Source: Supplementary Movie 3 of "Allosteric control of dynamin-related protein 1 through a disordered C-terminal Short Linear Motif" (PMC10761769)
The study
Drp1 is a GTPase involved in dividing mitochondria and peroxisomes. The authors remove or extend a short disordered segment at its C-terminal end and compare the variants with normal Drp1 in cell-free assays and in cells.

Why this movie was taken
It tests one variant, ΔCT6, which lacks the last six residues, on an artificial membrane. There are no cells. Lipid nanotubes (PC, PE, cardiolipin and 0.5% RhPE) are suspended freely between micropillars in a microfluidic chamber, and 0.5 µM ΔCT6 Drp1 is added with 1 mM GTP. Single grayscale panel: RhPE, a fluorescent lipid, shows the membrane; the protein itself is not labelled. Total fluorescence per unit length of tube is proportional to tube radius. Fluorescence microscopy, 100x objective, background subtracted. The printed clock runs from 0.0 to 43.2 s over 109 frames (about 0.4 s per frame); how 0 s relates to protein addition is not stated. Scale bar 3 µm.

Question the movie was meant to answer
What, if anything, happens to the nanotube membrane over time with this Drp1 variant and GTP, and where along the tube?

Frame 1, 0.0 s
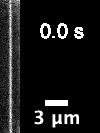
The membrane here is a lipid nanotube stretched freely between micropillars, a stand-in for the narrow neck of a dividing mitochondrion. Its cardiolipin, a mitochondrial lipid that Drp1 binds, recruits the protein from solution. In other work, Drp1 assembles on such tubes into helical collars, and assembly brings GTPase domains of neighbouring turns together. GTP hydrolysis then drives the collar to tighten, and the membrane beneath may narrow far enough to split. The ΔCT6 variant lacks only the last six residues of the disordered C-terminal end, so the experiment asks whether that short segment affects how Drp1 assembles, constricts or cuts.

At this moment the tube is intact and close to uniform: RhPE forms one unbroken line along the whole visible length. Because RhPE signal per unit length follows radius, a constriction would appear as a local dim stretch and a cut as a gap with separated ends. Neither is evident, and the small intensity variations along the tube are within the grainy noise. ΔCT6 is unlabelled and the time of its addition is not given, so the protein could already be bound, perhaps as sparse oligomers that have not yet deformed the membrane.

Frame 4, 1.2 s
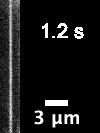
The nanotube stays whole over this 1.2 s, with RhPE in one unbroken line, but its membrane may already be slightly narrow at one site. Near the middle of the visible length, RhPE averaged over these four frames is about one sixth lower than on either side, over about half a micrometre. The dip is only a little deeper than the other uneven spots along the tube, and most of the faint beading rearranges with every frame, as noise would.

A short, lightly tightened ΔCT6 collar would look like this, and so would a small irregularity that the tube had before any protein bound. In other work, dynamin-family proteins must first build up enough subunits on the tube to form a collar, and only then does GTP hydrolysis squeeze the membrane. Because only the lipid is labelled, ΔCT6 may still be assembling, or may have bound without constricting. Optical blur would make a very short neck look shallower than it is.

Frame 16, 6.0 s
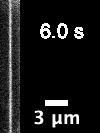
The nanotube is still whole at 6.0 s, and the slightly dim site near the middle of its visible length is still there: over this interval RhPE there stays about one sixth below its neighbours, deeper than any other stretch. The membrane therefore probably has a shallow, lasting narrowing at one place, although single frames are too noisy to show it clearly. The line as a whole has not faded, which argues against an even narrowing along the tube.

The tube also stays straight, as expected for a membrane held under tension between its anchor points. That tension favours a smooth cylinder, so a local neck has to be made and held by something, and a small ΔCT6 scaffold is the likely candidate. The site is not deepening, so any collar here is probably too small, or not yet working strongly enough, to squeeze further. The protein is unlabelled, so an irregularity already in the tube remains possible.

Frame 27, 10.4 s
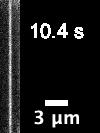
The nanotube stays intact through 10.4 s, and its one slightly dim site neither moves clearly nor deepens: RhPE near the middle of the visible length remains about one sixth below its flanks. Elsewhere the brighter and dimmer spots shift no more than neighbouring frames flicker, and the line shows no overall fading.

The absence of slow overall dimming suggests that ΔCT6 is not gradually squeezing the whole tube. If it acts, it will probably do so at discrete sites, and the persistent dim spot is the candidate for one. A steady depth would fit a small collar in balance, with subunits hydrolysing GTP and coming off about as fast as others arrive, but the unlabelled protein gives no direct view of this. A fixed irregularity in the tube would look the same so far.

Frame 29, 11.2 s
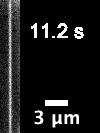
The nanotube did not visibly change between 10.4 and 11.2 s: RhPE remains one continuous line of similar brightness, so ΔCT6 has neither cut the membrane nor tightened a strong neck. In less than a second the shallow dim site near the middle cannot be told from flicker. The interval excludes only a break or a strong, lasting constriction in the visible stretch; slow collar growth, binding without constriction and an inactive variant all remain possible, since the protein itself is unlabelled.

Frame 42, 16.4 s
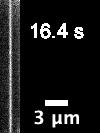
The nanotube is still whole at 16.4 s, and the shallow narrowing near the middle of its visible length persists: over these five seconds RhPE there averages about 15% below its flanks, while the rest of the tube has not thinned. ΔCT6 has therefore not visibly advanced the constriction, if it is the cause of this dim site.

The tube also stays straight and in place, which bears on the parts out of view. A cut there would probably release the tension and make the membrane recoil or go slack, so the tube has probably not been severed elsewhere along its suspended length.

A site that stays dim for many seconds without deepening suggests that forming a small neck and driving it to fission are separate steps. Subunits may still be gathering into a collar, or may bind and leave as they hydrolyse GTP; the unlabelled protein leaves these possibilities open.

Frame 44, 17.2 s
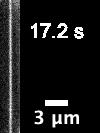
The nanotube did not visibly change between 16.4 and 17.2 s: RhPE still forms one straight, unbroken line, and the shallow dim site near the middle keeps about its earlier depth, so ΔCT6 has neither cut the membrane nor tightened a strong neck. Over so few frames that site barely stands out from the unevenness of the rest of the tube.

So short an interval mainly rules out a cut or a strong, lasting constriction in the visible stretch during this time. It cannot tell slow collar growth from binding without further constriction or from an inactive variant, because the protein is unlabelled.

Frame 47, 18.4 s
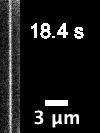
The nanotube did not visibly change between 17.2 and 18.4 s: RhPE still runs as one straight, unbroken line, and the shallow dim site near the middle stays about one sixth below its flanks, so ΔCT6 has neither cut the membrane nor deepened that narrowing. The tube's slight sideways wavering is very small and does not build into the slackening or recoil that a cut would probably cause.

If a collar sits at the dim site, it is holding the membrane only slightly narrow, or is shorter than the optical blur. Drp1 is known from other work to bind cardiolipin membranes and to form scaffolds that constrict tubes to variable extents (PMC6286342), so a weakly constricting ΔCT6 scaffold is plausible. The unlabelled protein leaves the choice between this and a fixed irregularity open.

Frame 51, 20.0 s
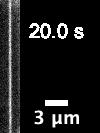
The nanotube did not visibly change between 18.4 and 20.0 s: RhPE stays one straight, unbroken line, and the shallow dim site near the middle persists without deepening, so ΔCT6 has neither cut the membrane nor squeezed it into a strong neck.

Nearly half the recording has now passed with this weak narrowing in place. If a small collar holds it, nucleation is already over and the slow step is growth or the conversion of GTP hydrolysis into tighter constriction; if the dim spot is only an irregularity, a collar may still have to nucleate. Either way the membrane could stay quiet for a long time and then narrow suddenly. The protein is unlabelled, so these cannot be separated.

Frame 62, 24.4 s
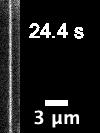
The nanotube stays whole between 20.0 and 24.4 s, and its narrow site begins to slide along the membrane: the spot where RhPE is about one sixth lower now lies roughly 0.2 µm from where it was, while the other small unevennesses keep their places. A mobile dim spot argues against a fixed camera or illumination pattern. It is what a short scaffold drifting on a fluid tube, or growing on one side, would do, although a lipid irregularity could also drift.

The membrane shows no lasting bright swelling. A tightening collar has to push lipid and enclosed fluid out of the narrowing stretch, which could briefly widen the tube beside it if they drained slowly, so the lack of a bulge agrees with the lack of strong squeezing. More than half the recording has now passed without deepening at this site, and only the lipid is labelled, so ΔCT6's presence there remains inferred.

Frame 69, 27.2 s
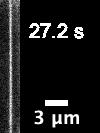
The nanotube stays whole between 24.4 and 27.2 s while its narrow site finishes a small slide: the dim spot now lies about 0.4 µm from its first position and is still about one sixth below its flanks. RhPE elsewhere stays one straight, even line, where spots that look dimmer in one frame recover in the next.

That contrast matters for the biology, because a tightened collar should hold the lipid beneath it narrow for as long as it stays assembled, as this one site does. Its steady depth during the slide suggests a small unit moving as a whole. ΔCT6 has still not cut the membrane or squeezed it further, and a collar that tightened and relaxed within a frame or so would be lost in the flicker. Whether ΔCT6 is bound here remains inferred, since only the lipid is labelled.

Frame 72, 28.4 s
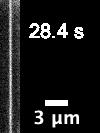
The nanotube did not visibly change between 27.2 and 28.4 s: RhPE stays one straight, unbroken line, and the narrow site near the middle holds its new position and its shallow depth, so ΔCT6 has still neither cut the membrane nor squeezed it into a strong neck. The other brighter and dimmer grains reshuffle with each frame.

So short an interval adds only that no cut or lasting strong constriction began here in this time. With about two thirds of the recording past, most of the membrane still keeps the radius that its tension and bending stiffness set, with one short stretch where something, probably a small scaffold, holds it narrower. The lipid signal alone cannot prove that this is ΔCT6.

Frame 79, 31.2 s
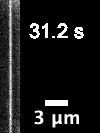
The nanotube did not visibly change between 28.4 and 31.2 s: RhPE stays one straight, unbroken line of similar brightness, and the narrow site near the middle remains only about 14% dimmer than its flanks, so ΔCT6 has still neither cut the membrane nor squeezed it into a strong neck.

Running out of fuel is an unlikely reason for the quiet. GTP is supplied at about 2,000 molecules per ΔCT6 subunit, and in other work Drp1 hydrolyses about 30 GTP per minute on cardiolipin nanotubes (PMC5587723), so the supply should last far longer than this recording, unless the protein was added long before it began. The limiting step is more probably growth of the collar, or the conversion of hydrolysis into constriction. With only the lipid labelled, the frames cannot show which, or prove that ΔCT6 is bound here.

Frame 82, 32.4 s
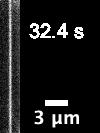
The nanotube did not visibly change between 31.2 and 32.4 s: RhPE stays one straight, unbroken line, and the shallow site near the middle shows no deepening, so ΔCT6 has still neither cut the membrane nor squeezed it into a strong neck.

The starting width of the tube may also matter. In other work, Drp1 cuts tubes up to about 200 nm in radius often and those above 250 nm not at all; on the wide ones it narrows discrete sites that later relax (PMC6286342). RhPE gives only relative radius here without a calibration, so slow progress could reflect this particular tube as well as the missing six residues. Normal Drp1 on tubes of similar radius would be needed to tell these apart, and the unlabelled protein still leaves its binding unknown.

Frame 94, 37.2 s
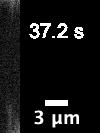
The nanotube narrows at one site and is then severed there, or very close to it. The shallow dim site near the middle of the visible length starts to deepen at about 33.6 s: RhPE there is about 15% below its flanks until 33.2 s, about 30% at 34.4 s and nearly 40% by 36.0–36.4 s, over only about half a micrometre, while the rest of the tube keeps its brightness. At 36.8 s the line is still traceable, but its signal falls to half at the same site and recovers gradually over about 4 µm on either side. By 37.2 s the sharp line is gone along the whole visible length, leaving diffuse haze toward both ends.

A local neck that tightens over some three seconds is what a ΔCT6 collar driven by GTP hydrolysis would make, and it argues against sudden random rupture. The broad dip at 36.8 s could be membrane thinning around the neck, but its shape also fits a cut during that exposure, with both ends already recoiling. Optical blur hides the true neck width. The protein is unlabelled, so the collar itself is inferred.

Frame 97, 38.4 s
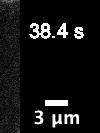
The nanotube stays absent: by 37.6 s the haze left toward both ends has gone, and through 38.4 s the stretch between the anchors holds no sharp membrane. The cut ends have therefore probably withdrawn beyond the visible length within about a second of the cut. The clearing from the middle outward strengthens the case for a true cut over loss of focus, since a defocused tube should blur along its whole length.

The recoil itself needs no protein. A stretched tube stores bending energy, so once severed it shortens and its lipid probably flows back into the membrane at each anchor. The soft glow that remains at one end does not show such gathering, because a similar glow was already there while the tube was intact; it is probably out-of-focus membrane near an anchor. The speed of recoil reflects tension and drag, and does not tell whether a ΔCT6 collar made the cut.

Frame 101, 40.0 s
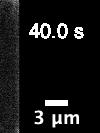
The nanotube does not return where it had been suspended: up to 40.0 s no RhPE line re-forms along its former path. A faint signal does appear along one side of the visible strip from 39.2 s and is clearest at 40.0 s. It is present only in frames where the border of the strip has also shifted, and that side already carried a similar faint signal while the tube was intact. It is therefore probably a neighbouring membrane, or its glow, brought in by image alignment that lost its main reference when the tube vanished.

This weakens the idea that an intact tube has swung aside, although slack membrane near the edge is not fully excluded. The severed ends have not rejoined, as expected once their lipid has drawn back toward opposite anchors.

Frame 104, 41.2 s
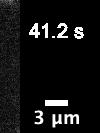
The nanotube has not come back: at 41.2 s its former path holds no RhPE line. The faint signal along one side fades after 40.4 s and is gone at 40.8 s, when the border of the strip returns to its usual place, so it probably reports image alignment and a neighbouring signal, not movement of the severed tube. The diffuse glow near one end resembles the glow present there before the cut.

An intact tube under tension should have settled back into a straight, focused line, so the lasting gap supports fission. If the deepening neck was the work of a ΔCT6 collar, the variant can constrict and sever this membrane without its last six residues. With the protein unlabelled, that attribution rests on the place and timing of the neck.

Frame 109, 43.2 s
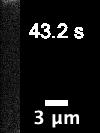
The nanotube does not return before the recording ends: no straight, focused RhPE line re-forms between 41.2 and 43.2 s, so the tube has been missing for about six seconds. Lasting scission explains this best, because severed ends would find it hard to rejoin once their lipid has retracted. The glow still present at one end was there before the cut and does not measure retracted lipid. The faint rises along one side at 42.0 and 42.8 s again coincide with shifts of the strip's border, so they are weak evidence for any slack membrane.

The tube broke at or near the one site that had been narrowing, which makes ΔCT6-driven constriction and fission the most likely account. Its last six residues would then not be essential for cutting this membrane. The unlabelled protein and the single event still leave the cause inferred, and the recording alone cannot say whether the variant is faster or slower than normal Drp1.

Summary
The nanotube is a bare model of a mitochondrial division neck: cardiolipin can recruit Drp1, and tension keeps the membrane a smooth cylinder. In other work, Drp1 forms collars on such tubes and uses GTP to squeeze and cut them. From 0.0 to about 33 s the RhPE line stays straight, continuous and similarly bright, except for one shallow dim site near the middle of the visible length. Averaged over several frames, that site is about 15% dimmer than its flanks, and it slides about 0.4 µm along the tube, mostly between 20 and 28 s. From about 33.6 s it deepens, reaching nearly 40% by 36.0–36.4 s. At 36.8 s the signal at the same site falls to half, with dimming spread about 4 µm to either side. By 37.2 s the tube is gone along the whole visible length; the remaining haze toward both ends clears by 37.6 s, and no tube re-forms by 43.2 s. Local constriction followed by scission and recoil explains this best. A ΔCT6 collar is the likely cause, but the protein is unlabelled.

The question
The movie shows constriction at one site and then loss of the tube, most probably by fission. The neck tightens over about 3 s and the cut falls between 36.4 and 37.2 s. The place is near the middle of the visible stretch, because the last visible dimming is centred on the site that had been narrowing; whether the cut lies under the collar or at its edge cannot be resolved. If ΔCT6 made the neck, its last six residues are not essential for constricting or cutting this membrane. In the paper's companion recording of normal Drp1, many discrete dim sites form and deepen but the tube is still uncut at 389 s, whereas a ΔCT4 tube narrows at discrete sites and is lost at about 38 s. Those are single tubes, without calibrated radii or known times of protein addition, so they suggest easier fission without the tail but do not prove it.

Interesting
First, a weak narrowing appears to persist for some 33 s before a fast final squeeze. The two phases could be a small collar that grows slowly and then a switch to effective constriction. I am fairly sure of the late deepening and moderately sure of the early shallow site, which single frames do not show; it could have begun as an irregularity in the tube. Labelled ΔCT6 would test this.

Second, roughly 17 µm of tube clears within 0.8 s of the last frame with a clearly continuous line. If it was cut near the middle, each end moved at about 10 µm/s or more. The V-shaped dimming at 36.8 s may be recoil caught during one exposure, which would make it faster, or thinning around the neck. Such recoil suggests that no long rigid protein coat held the tube. Confidence is moderate to low; faster imaging and laser cutting with and without ΔCT6 would test it.

Third, a faint signal along one edge of the strip, present from 0.0 s, disappears with the tube and returns at 39.2–40.4, 42.0 and 42.8 s, each time with a shift of the strip's border. It is probably a neighbouring membrane or its glow moved in and out by image alignment, and gives little support to a displaced, uncut tube. Why it disappears with the tube is unclear. A wider field would settle this.

